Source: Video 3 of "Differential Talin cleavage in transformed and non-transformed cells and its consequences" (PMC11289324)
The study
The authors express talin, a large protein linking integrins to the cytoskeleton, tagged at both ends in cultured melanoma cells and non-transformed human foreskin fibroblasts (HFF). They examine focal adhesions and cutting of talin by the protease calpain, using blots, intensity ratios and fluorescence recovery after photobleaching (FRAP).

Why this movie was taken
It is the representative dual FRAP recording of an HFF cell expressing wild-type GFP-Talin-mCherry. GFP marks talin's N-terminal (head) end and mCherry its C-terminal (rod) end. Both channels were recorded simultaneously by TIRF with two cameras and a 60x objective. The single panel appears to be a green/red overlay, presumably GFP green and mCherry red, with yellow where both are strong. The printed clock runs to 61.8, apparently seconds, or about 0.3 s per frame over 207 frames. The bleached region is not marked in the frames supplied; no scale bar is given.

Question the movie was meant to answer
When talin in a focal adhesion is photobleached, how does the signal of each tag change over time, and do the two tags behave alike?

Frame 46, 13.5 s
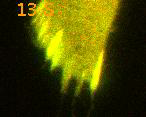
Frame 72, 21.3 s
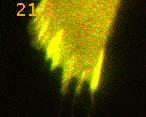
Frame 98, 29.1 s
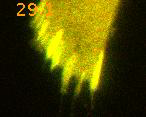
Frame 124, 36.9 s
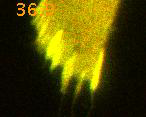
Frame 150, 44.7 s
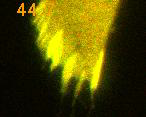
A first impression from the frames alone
Protrusion and withdrawal pass along the cell edge toward the bleached tip while the adhesions behind it stay fixed. Seen: a faint talin-containing fringe starts outward at about 12-13 s. It peaks first away from the tip (about 17-20 s), then nearer the broad plaque (about 24-35 s), and is withdrawn by about 38-41 s. The plaques behind it do not slide. Known: fibroblast edges show local, travelling protrusion cycles. Inference: an actin-driven protrusion wave could run along an anchored edge, decoupled from talin turnover. The fringe appears about 10 s after a strong bleach pulse, so a light-triggered response is also possible. Membrane lifting and settling in the TIRF layer could look the same. The background does not mention edge dynamics.

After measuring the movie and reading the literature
Staggered edge ruffling beside stationary cell adhesions
In one fibroblast, two neighbouring stretches of one side push out by about three pixels and mostly pull back within about 40 seconds, slightly out of step, while the large adhesions behind them stay put; this looks like ordinary cell-edge activity.

The decisive tests cannot be run: there is no unbleached fibroblast, no second HFF movie, no actin or membrane marker and no raw data. What follows describes one margin of one cell; cause and mechanism are untested.

Cells on glass constantly push out and pull back thin sheets at their edges. Here a faint strip beside the left-hand adhesions does so. Both talin tags show it, the outline advances 2.4-3.4 pixels beyond its late position against 0.15 pixel noise, and the adhesions behind shift 0.1 pixel or less. Drift and changing background do not explain it.

The travelling wave is only partly supported. There are two lobes. In 2 of 2 the advance comes later nearer the tip (rho 0.68 and 0.94), but withdrawal follows that order in only 1 of 2; the upper lobe withdraws the opposite way (rho -0.99), and the margin between them fits neither. The upper lobe rises at 12-20 s and falls at 25-33 s; the lower rises at 15-30 s and falls at 28-39 s, with part of it already out soon after the bleach. Nor is everything withdrawn: beside the plaque the edge ends about 2 pixels further out, and the upper margin overshoots inward before recovering. Two neighbouring protrusions out of step describe this better than one wave.

Was it caused by the bleach? Rows 33-47 already advanced about 1 pixel before it, in 3 of 3 segments in green and clearly in 2 of 3 in red. Against this, green brightness rose 7% in those frames, other segments drifted out by up to 0.8 pixel, and part of the right margin moved up to 1.4 pixels in green. So it is weak evidence against triggering, which stays open. Settling in the TIRF layer is also not excluded: signal inside the edge is steady at the upper lobe but rises at the lower.

Of 2 other movies, 1 (Video 1, one MDA231 cell) shows a larger sideways-spreading protrusion; Video 2 has no margin.

None of Figures 1-4, S1 or S2 plots edge motion. The nearest paper opened, PMC4167701, reports such cycles beside adhesions in REF52 and, similarly, HFF: 38+/-30 s out, 28+/-21 s back. Lateral membrane waves are known to me here by citation title only. The caption and clock disagree threefold, so speeds are uncertain. I conclude: most likely ordinary edge cycling, low interest.

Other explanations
1. Bleach-light-triggered (about 12%). For: the main rises of both lobes (11.7 s on) follow the bleach at 1.8 s; cytoplasm near rows 40-50 is dimmed to 0.75-0.89 of before. Against: a small pre-bleach advance at rows 33-47, qualified by the 7% G brightening; the farther upper lobe, dimmed only 3-5% at rows 25-30, rose first, not the nearer. Not excluded without an unbleached cell.
2. Membrane lifting/settling or ruffling in the TIRF layer (about 10% as the whole cause). For: only TIRF signal exists; quick recovery at about 46 s. Against: the contour moves progressively, and signal 5-11 px inside at rows 25-28 stays 187-192. Counter-evidence: at rows 40-49 that inside signal rose from 168-194 to 190-213 during the movie, which settling or bleach recovery could cause.
3. Drift, focus, scaling or codec artefact (about 3%). Against: adhesions fixed, background constant, both channels agree, no duplicate frames. Counter-evidence: early G brightening, and red lamella brightness rises 178 to 192 over the movie; neither makes a transient local fringe.
4. Talin redistribution without edge movement: both tags enter previously dark background together; not separable without a membrane dye.

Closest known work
Nearest opened: PMC4167701 (passages). Same: protrusion-retraction cycles of fibroblast lamellipodia beside adhesions, by kymographs at multiple edge positions (18 filopodia adhesions in 6 cells), HFF kinetics stated similar to REF52. Differs: beta3 integrin and membrane dye, spreading cells, confocal, filopodia adhesions; the passages read do not describe travel along the edge. Left as new: only that one talin-labelled HFF shows two out-of-step stretches beside mature adhesions. PMC4766498 (passages): subminute, micrometre fibroblast edge cycles with Rho GTPase sensors. PMC5923236 (passages): local protrusion differences; its references name Dobereiner 2006 'Lateral membrane waves constitute a universal dynamic pattern of motile cells' and Barnhart 2017 'Adhesion-dependent wave generation in crawling cells', both by title only. PMC9954793 (passages): near-infrared effects on 3T3/PC12 protrusion, other wavelengths and minutes. PMC3278835 (passages): no travelling wave found. PMC3206032 (search summary only): ventral waves, a different structure.

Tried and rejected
My first draft said each lobe falls almost at once and that the pre-bleach advance was 1.6 px; the added test narrowed both. Three thresholds in both channels: two lobes clear at 40 and 60, weak at 100. Horizontal edges below row 58 are unreliable at the serrated plaque. Fringe red/green ratio (0.58-0.92 against 1.11 in lamella) was dropped as a height test: display scaling and low signal. Video 1 contour jumps, so projected area was used.

